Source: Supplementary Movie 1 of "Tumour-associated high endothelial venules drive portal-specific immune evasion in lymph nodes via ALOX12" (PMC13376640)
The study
The authors ask whether breast cancer cells in lymph nodes behave differently depending on the type of blood vessel they meet. High endothelial venules (HEVs) are specialised venules of lymphoid tissue, different in form and function from vessels with flat endothelium. They use patient samples, mouse models and cell assays.

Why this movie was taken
It is part of the basic description of tumour cells and HEVs in a living lymph node. EO771 mouse breast cancer cells expressing GFP (green) were injected into the mammary fat pad; about 20 days later the node was imaged through an implanted window in the anaesthetised mouse by multiphoton microscopy (25x objective, depths 0-200 µm). HEVs carry tdTomato (red) under the HEV-restricted gene Chst4. The paper calls the mice Chst4-tdTomato; the movie legend says Chst4-CreERT2-tdTomato. Single panel; the printed clock runs from 0 to 9 h. Frame interval not stated. Scale bar 50 µm.

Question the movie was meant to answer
How do tumour cells in the lymph node behave over time in relation to HEVs?

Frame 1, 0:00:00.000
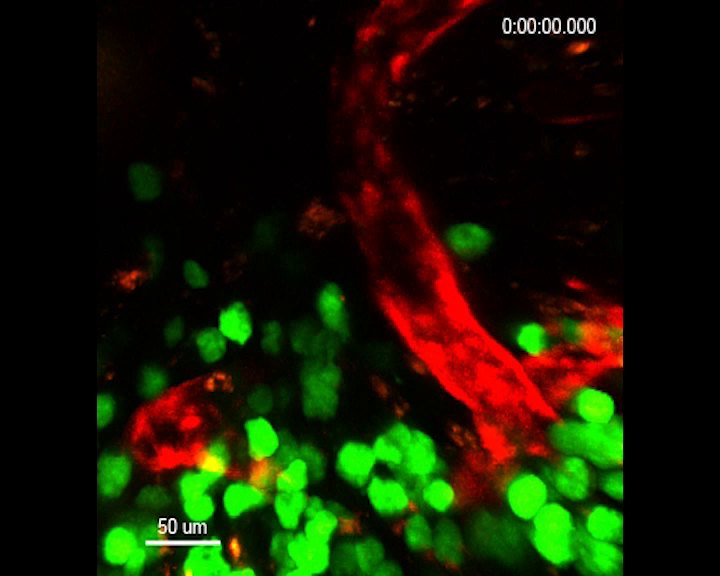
This lymph node normally uses its HEVs as entry gates. Their plump endothelial cells express Chst4, a sulfotransferase that helps build the sugar ligands L-selectin grips, so circulating lymphocytes slow, stick and cross the wall into the tissue. EO771 cells instead usually reach a node through afferent lymph and invade inward. The experiment now asks what they do once they share the tissue with HEVs: ignore them, gather around them, or move along or through their walls.

At time zero the metastasis is already established. GFP-positive tumour cells, mostly rounded and roughly 20–25 µm across, pack into clusters on one side of the field, while scattered cells sit ahead of the mass, suggesting a loose invasive edge. The tdTomato-labelled endothelium outlines a long HEV with an apparent lumen that runs into this edge, and a second HEV seen as a ring. Tumour cells lie against both; signal overlap at the ring's rim could be contact or cells stacked in depth, so entry cannot be claimed. Dimmer tumour cells are probably deeper. The dark space is not empty: it presumably holds unlabelled lymphocytes and stroma. Speckled orange bodies may be autofluorescent macrophages. One frame cannot show who is moving.

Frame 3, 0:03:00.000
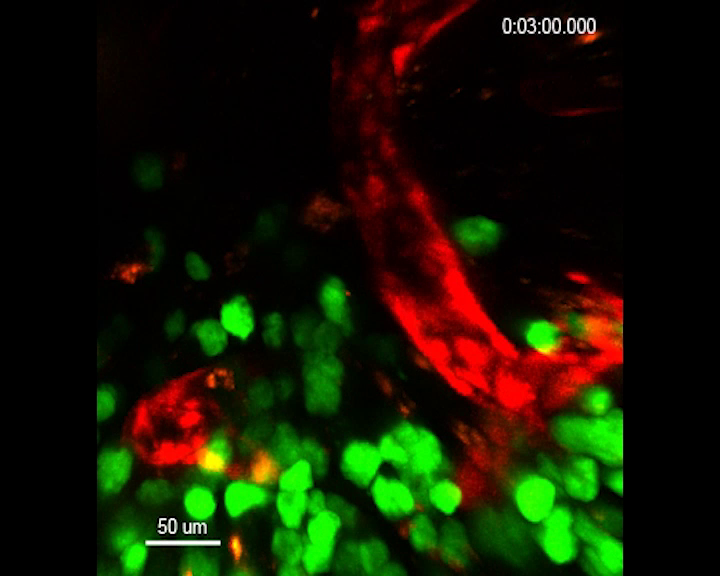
Over these three minutes the tumour cells hold their places around the HEVs. Nearly all keep the same neighbours, and they shift only a few micrometres in the same general direction as the vessel wall, so the tissue has moved, not the cells. That fits tumour cells in other tissues, which typically cover only a few micrometres at most in this time, far less than the lymphocytes that are invisible here.

The HEV's lower end looks rebuilt, but endothelium would hardly remodel this fast. A bright tumour cell beside the ring-shaped HEV also vanishes and another near the branch shrinks, so the optical plane has probably shifted. The new plane shows the HEV connecting with a side branch, which refines the earlier picture of a vessel simply running into the tumour edge. Plump tdTomato-positive bodies between its walls are probably bulging endothelial cells, typical of HEVs. The tumour cell beside this branch now overlaps its wall more, suggesting close apposition, but depth overlap could explain it and entry is not shown.

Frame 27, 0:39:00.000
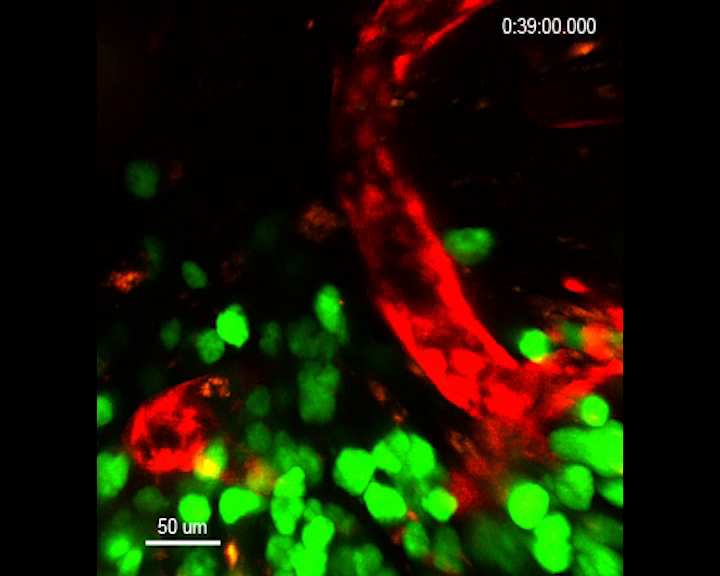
The tumour cells stay put beside the HEVs for another 36 minutes: neighbours keep their arrangement in the clusters while cells and vessel slide together by about 7 µm, so this is again mostly tissue drift. Adhesion and crowding probably restrain them, as slow tumour movement in other tissues would allow. The tumour cells overlapping the ring-shaped HEV and the side branch keep that overlap without advancing further, which fits stable apposition or depth stacking better than rapid crossing.

The lone cell along the long HEV now appears to touch its wall, but it travelled barely differently from its neighbours; the wall's fuller outline closes most of the gap. That filling-in probably reflects a slightly different optical plane, since Cre-activated tdTomato does not report minute-scale Chst4 changes. Small dark gaps now separate plump endothelial cells at the junction; they could be unlabelled lymphocytes in the wall, but this is a guess.

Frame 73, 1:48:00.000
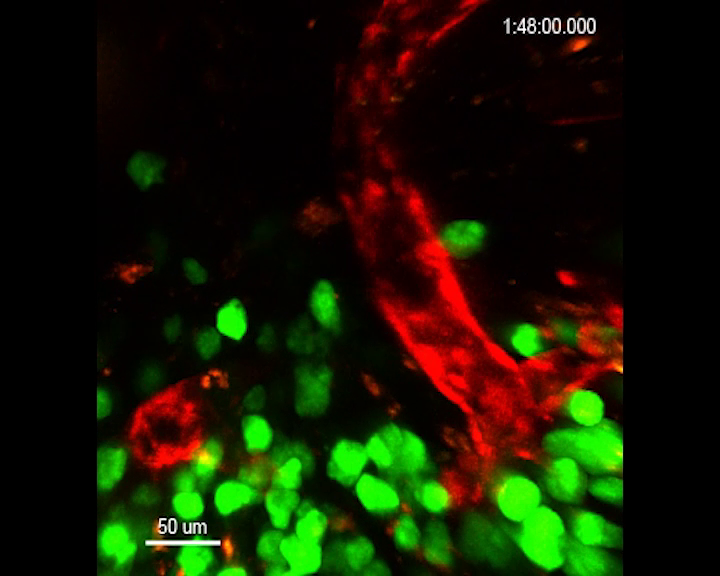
The metastasis stays settled around the HEVs for another 69 minutes. Tumour cells keep their neighbours, and most of their few-micrometre displacement follows the tissue, so the lone cell still rests against the long HEV without crossing it, although its centre ends perhaps 2 µm nearer the wall.

One cell between the ring-shaped HEV and the cluster seems to light up: its GFP signal begins to rise after a node slip at about 1:27 and is strong by 1:48, while the dim cell just above stays dim. It lies where the bright cell that vanished at 0:03 had been, and its surroundings again look like the opening view. The same cell has therefore most likely come back into the optical plane as the tissue shifted; neither migration nor new GFP synthesis is needed, and a stable reporter would accumulate more slowly.

The HEV supports this reading. By 1:48 its lower end again reaches down between tumour cells, much as at the start, and its wall signal is thinner. The overlap at the ring's rim weakens in the same step, favouring depth stacking or contact outside the wall over entry.

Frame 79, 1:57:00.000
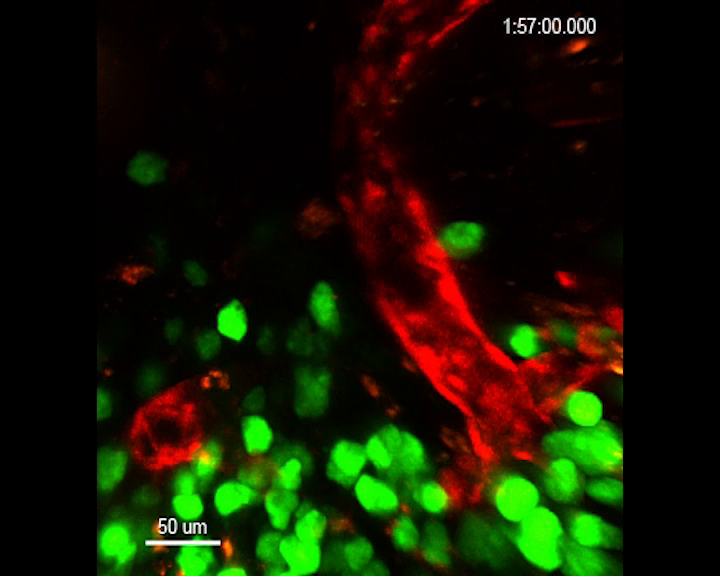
The tumour cells stay settled around the HEVs for these nine minutes. Clusters keep their neighbours, the lone cell still rests against the long HEV, and the cell by the side branch holds its place at the wall. Shifts of about 1–2 µm are no larger than the tissue jitter. The plump endothelium at the junction also keeps its main outline, and small changes in its tdTomato signal are within frame-to-frame variation, so nothing here indicates wall opening or remodelling.

The cell that returned to view beside the ring-shaped HEV stays bright while the one above it stays dim, so the node is resting for now at a depth close to that of the opening view. The reduced overlap at the ring's rim also persists without spreading inward, and no clear GFP-positive cell appears inside the long HEV's lumen. Nine minutes is probably too short to rule out slow crossing, but contact outside the wall remains the simpler reading.

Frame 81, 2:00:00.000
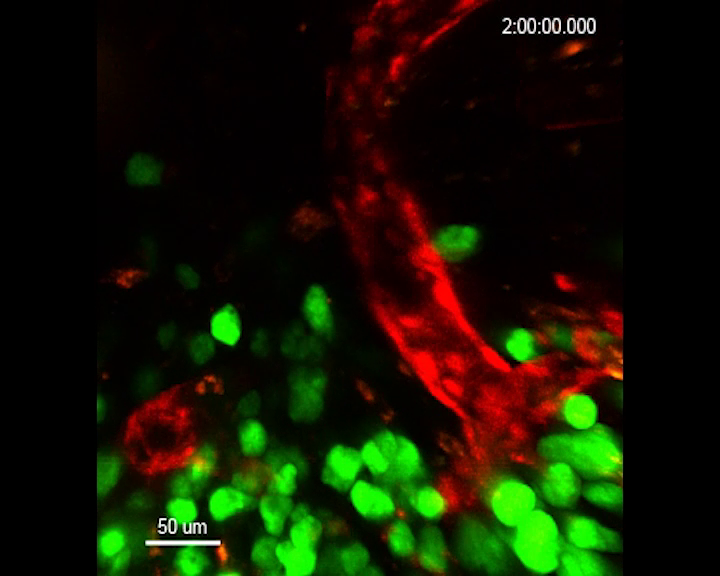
The tumour cells and HEVs are carried along together in these three minutes. Cells in the clusters, the lone cell on the long HEV and the vessel wall all slip the same way by roughly 3–5 µm while keeping their neighbours. Separate cells would hardly migrate in step with endothelium, so the node itself probably moved, through breathing, pulse or slow relaxation under the window. The slide is slightly uneven across the field, as expected of soft tissue or of motion during the scan.

The cell that had returned to view beside the ring-shaped HEV now loses some GFP signal and looks smaller, just as a segment of the HEV wall near the junction fades. GFP is too stable to drop this fast, so both probably tilted partly out of the optical plane, another sign that tissue depth, not this cell's behaviour, sets its brightness. Contacts at the walls persist, with no visible entry.

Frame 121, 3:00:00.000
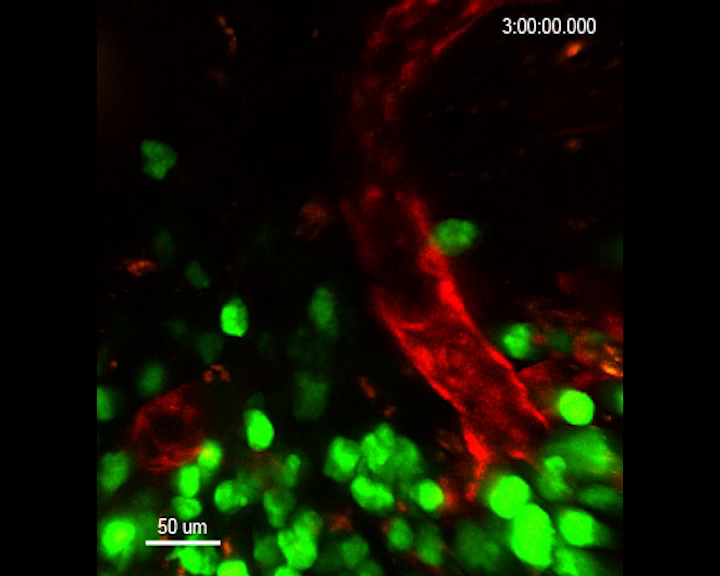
The tumour cells stay lodged around the HEVs for this hour, while the node deforms slowly under them. The ring-shaped HEV, tumour cells beside it and an autofluorescent body move roughly 5–12 µm toward the long HEV, while its wall moves only about 3 µm. Shared movement across such different structures indicates tissue strain, not migration.

The lone cell shifts a few micrometres against the wall's drift, so it ends about 3–4 µm closer and its edge just overlaps the endothelium. The nearby cluster moves almost as much relative to the wall, so compression could bring them together; active approach is possible.

The optical plane probably tilts too: the side branch fades as the long HEV's walls sharpen into two lines, and some tumour cells dim while others brighten. It is therefore unlikely that the HEV sealed or lost its branch. The cell that had dimmed beside the ring regains GFP signal by about 2:30, which fits such tilting. Another cell becomes clearer against the ring's rim but stays outside the lumen. The far isolated cell turns from round to lobed, perhaps by protruding, though a new slice could look similar.

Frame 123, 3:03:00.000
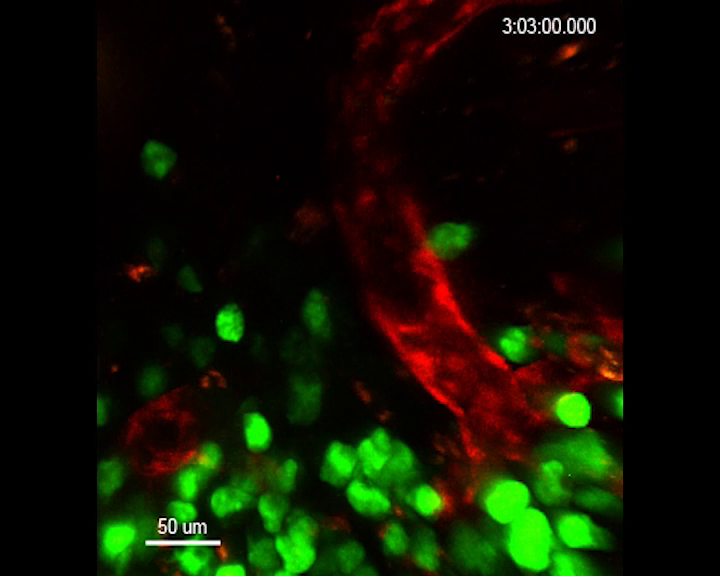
The node slips again, carrying HEVs and tumour cells together. In three minutes the ring-shaped HEV, the long HEV with its attached lone cell, and the clusters move about 3-6 µm in a similar direction, while the far isolated cell barely shifts. This uneven slide partly reverses the ring's drift toward the long HEV over the past hour, so that displacement was at least partly recoverable tissue deformation, not tumour cells pulling on vessels.

At the junction, the HEV wall facing the side branch loses its sharp outline, and tdTomato-positive endothelium again looks continuous with the branch. The wall probably did not open in three minutes; a slightly different slice explains this better and supports the view that the branch never sealed.

The far isolated cell has lost its lobes and looks compact, so my suggestion that it was protruding is weaker: any protrusion was brief, or the slice changed. The tumour cell at the ring's rim dims but stays outside the lumen, and no entry is visible.

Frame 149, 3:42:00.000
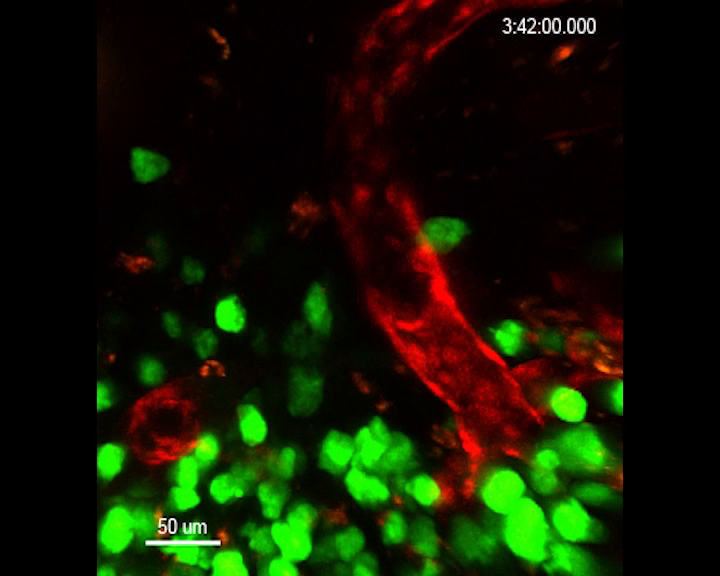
The metastasis stays lodged around the HEVs for another 39 minutes while the node keeps deforming. Tumour clusters, the ring-shaped HEV and nearby autofluorescent bodies shift together by about 6–7 µm toward the upper field, whereas an autofluorescent body at the far end moves the opposite way. The far isolated tumour cell goes with that body, so its roughly 7 µm displacement probably reflects local compression rather than migration.

That cell does become angular again by 3:09 and stays so, with its outline still varying. Lasting angularity makes an active change of shape more plausible than I last suggested, though a new slice remains possible.

GFP and tdTomato both strengthen around the ring and its lumen becomes clearer, so better focus is likelier than new reporter synthesis. The rim cell brightens but stays outside the dark lumen. At the junction, the wall facing the branch sharpens again, supporting changing slices over repeated opening and closing. The lone cell keeps its contact with the long HEV, with no visible crossing.

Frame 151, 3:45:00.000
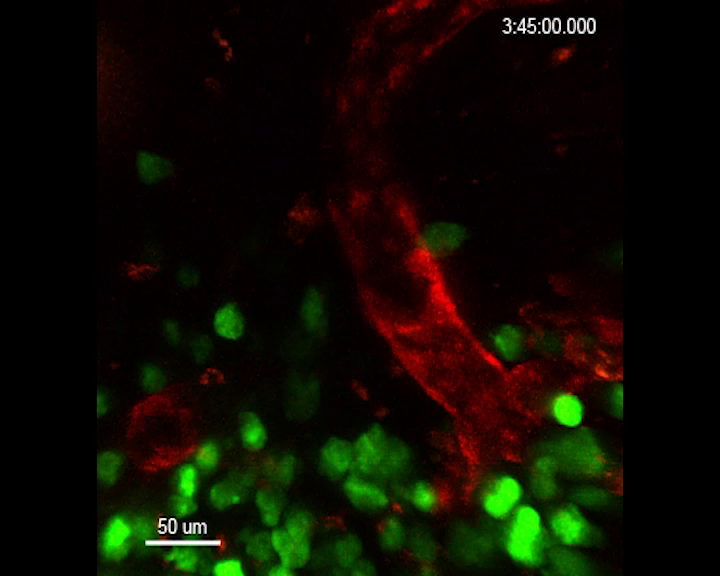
The metastasis keeps its arrangement around the HEVs while the node slips back. Tumour clusters, the ring-shaped HEV, the lone cell on the long HEV and autofluorescent bodies all move about 3–6 µm in a similar direction, undoing much of the preceding upward drift. The far isolated cell moves by a similar amount and keeps its angular outline, so nothing shows independent migration.

GFP, tdTomato and autofluorescence weaken together, which points to less excitation or detection, or a changed slice, rather than reporter loss. The rim cell's earlier brightening therefore says little about its approach to the HEV. In the weaker signal, two previously uniform tumour bodies below the junction look bilobed; they may be touching cells or lobed ones, and division is not shown.

The HEV wall facing the side branch again blurs into the branch as the tissue slips, repeating the 3:03 pattern and favouring a changed slice over real opening. Wall contacts persist without visible entry.

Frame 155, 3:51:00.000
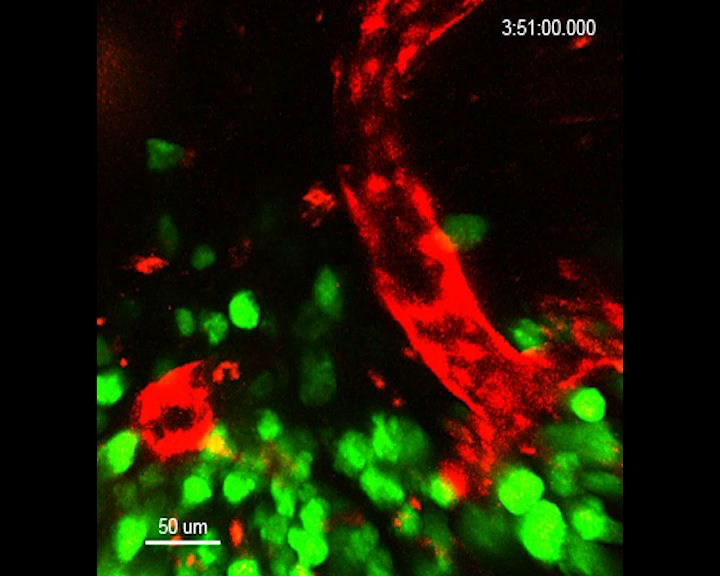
The metastasis keeps its arrangement around the HEVs, and the abrupt change here is in how the node is sampled. Almost nothing moves until 3:48. By 3:51 tumour cells, both HEVs and autofluorescent bodies have all shifted about 10–17 µm the same general way, while GFP, tdTomato and autofluorescence brighten together. Independent cells would not do this in step, so the node probably slipped or was repositioned and refocused, with more excitation or gain.

The thicker HEV walls and narrower ring lumen therefore do not show endothelial swelling or Chst4 induction. Some tumour cells near the ring appear or change shape, fitting a new slice. The two bilobed tumour bodies below the junction look single and rounded again, which gives no support to division, although saturation may hide a cleft.

The new view does show endothelium continuing from the junction into the side branch along two walls, supporting a lasting connection. Overlap strengthens where tumour cells meet the ring, the branch and the HEV's lower end, but near-saturated signal exaggerates it, and the ring's lumen holds no GFP-positive cell.

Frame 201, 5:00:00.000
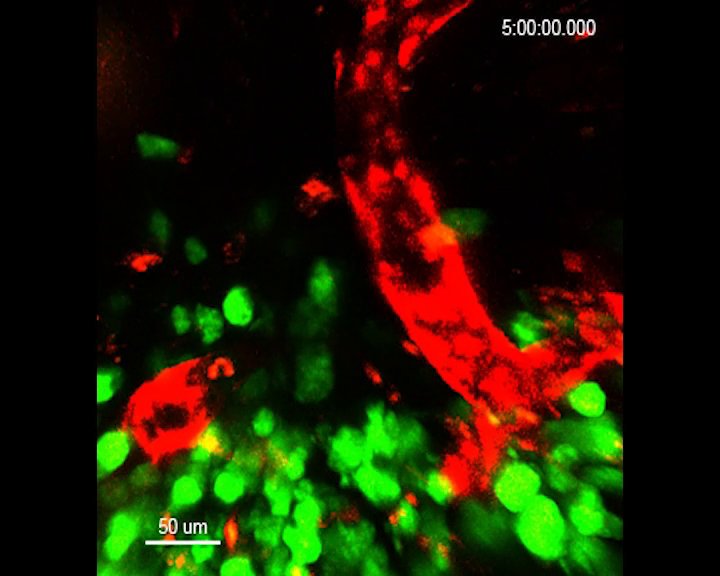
Tumour material now seems to be meeting the HEV more closely in two places, while the metastasis otherwise stays put and drifts only about 2–7 µm with the node. The lone cell is beginning to push into the long HEV's wall. It stretches to more than 40 µm long, its inner end spreading across the bulging endothelium as its outer body dims, and it advances about 4 µm relative to the wall. Cells at the side branch gain only about 1–3 µm, so shared drift does not explain all of this. A leading protrusion into or over the endothelium is likely, although cell and wall could still overlap in depth.

At the junction, a faint patch of GFP overlapping tdTomato is visible by 4:48, and by 5:00 clearer patches, only several micrometres across, lie within the HEV's outline, with a small GFP-positive fragment just outside. They are too small for whole tumour cells in section, so they may be protrusions, the tip of a cell rising into the plane, or debris taken up by another cell.

The HEV's tdTomato also fills in steadily, probably through a slowly changing slice, which could exaggerate both overlaps. The ring's lumen remains free of GFP-positive cells.

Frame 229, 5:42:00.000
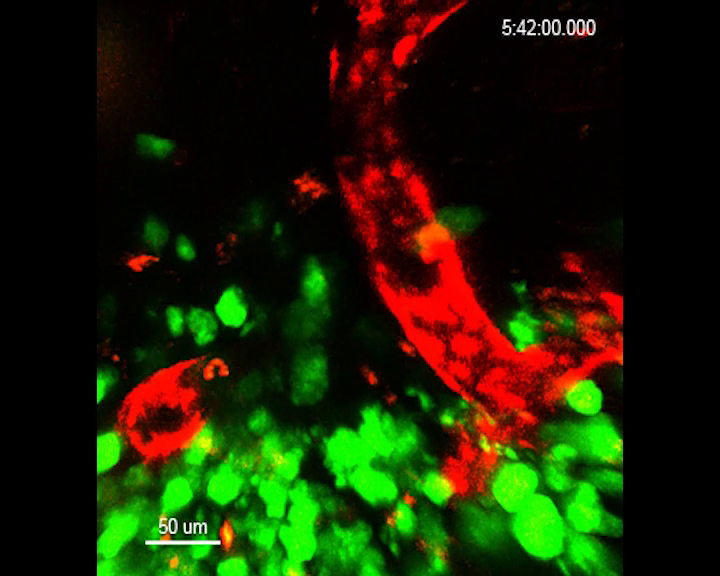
The lone cell now stretches across the long HEV's wall. It reaches about 50 µm in length, a third longer than when it lay outside, and by 5:24 its inner end forms a hooked lobe about 15 µm wide that protrudes beyond the bulging endothelium. Roughly half of its section now lies inside the wall's outer edge. This looks like a cell feeding itself through the endothelium, as in the early phase of intravasation, though passage just above or below the wall would look similar in one plane.

At the junction, the overlapping GFP patch persists, and from about 5:24 more patches, roughly 5–12 µm across, appear along and just outside the wall, while the endothelium among them becomes patchy. Thin tumour protrusions, cell fragments or material inside phagocytes all fit. GFP rises about 30% across most of the field in one step at 5:12, with a small node slip and no rise in tdTomato, so detection makes faint pieces easier to see and their growth should not be overread.

The ring's wall thins as its lumen widens, so the slice is probably changing there. The clusters otherwise drift about 4–6 µm with the node, and the ring's lumen stays free of GFP-positive cells.

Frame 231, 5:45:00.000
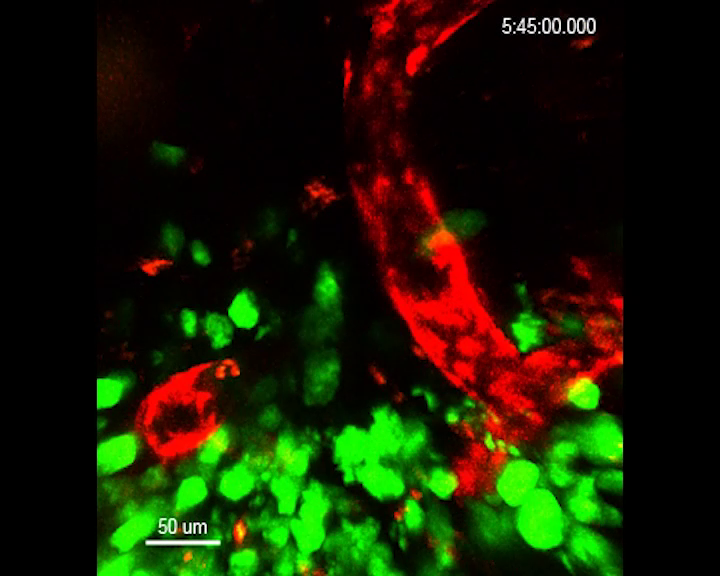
The node is being squeezed unevenly, carrying HEVs and tumour cells with it. In three minutes the ring-shaped HEV, the far isolated cell, nearby tumour cells and autofluorescent bodies shift about 8–11 µm toward the long HEV, while tumour cells around the side branch move only about 2–5 µm. Such graded motion, shared by vessels and cells, indicates tissue strain, so the narrowing gap between ring and long HEV is not attraction or migration.

At the junction, the small GFP-positive patches survive this slip and keep roughly their places along the wall. They are probably real material held there, but they do not clearly advance.

The lone cell stays stretched across the long HEV's wall, still nearly 50 µm long. Its inner lobe narrows to about 12–13 µm and ends in a faint fringe reaching past the endothelium into the dark lumen. Both reporters dim by about 15–20% in this step, so some of the lobe's apparent shrinkage comes from the changed view; a retreat is not shown, because the cell still reaches as far inward. Overlap increases at the side-branch cell, probably for the same reason, and the ring's lumen still shows no GFP-positive cell.

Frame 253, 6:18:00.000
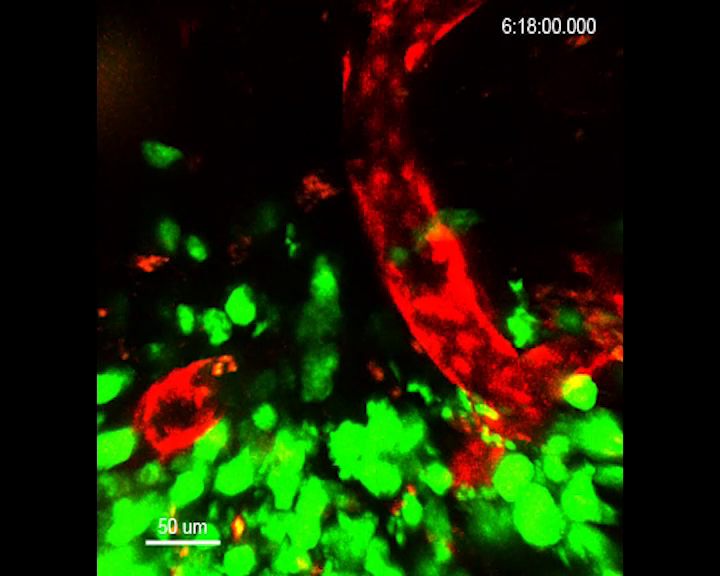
The lone cell sends a thin process into the long HEV, and its tip becomes a separate rounded body. From 5:48 a faint, beaded strand extends from the cell's inner end across the dark lumen; by 5:57–6:03 the tip swells into a GFP-positive body about 10 µm across, and by 6:18 only a faint, thinning gap of signal links the two. Meanwhile the cell's own centre passes to about 4 µm inside the wall's outer edge. A leading protrusion that blebs or sheds its tip into the vessel explains this sequence well. Blood flow would sweep away a loose piece, so the body is probably held by the strand or the wall, or lies just above or below the flowing lumen, and the parent cell has not fully crossed.

GFP jumps by about 45% at 5:51 evenly across the field while tdTomato does not. That is a change in detection, so the brightening of a cell near the ring and of many neighbours says nothing about their biology; the strand was visible just before it.

At the junction, the small GFP-positive patches persist without advancing much, their greater clarity coming partly from the same step. The cluster drifts about 3–5 µm with the node, and the ring's lumen still holds no GFP-positive cell.

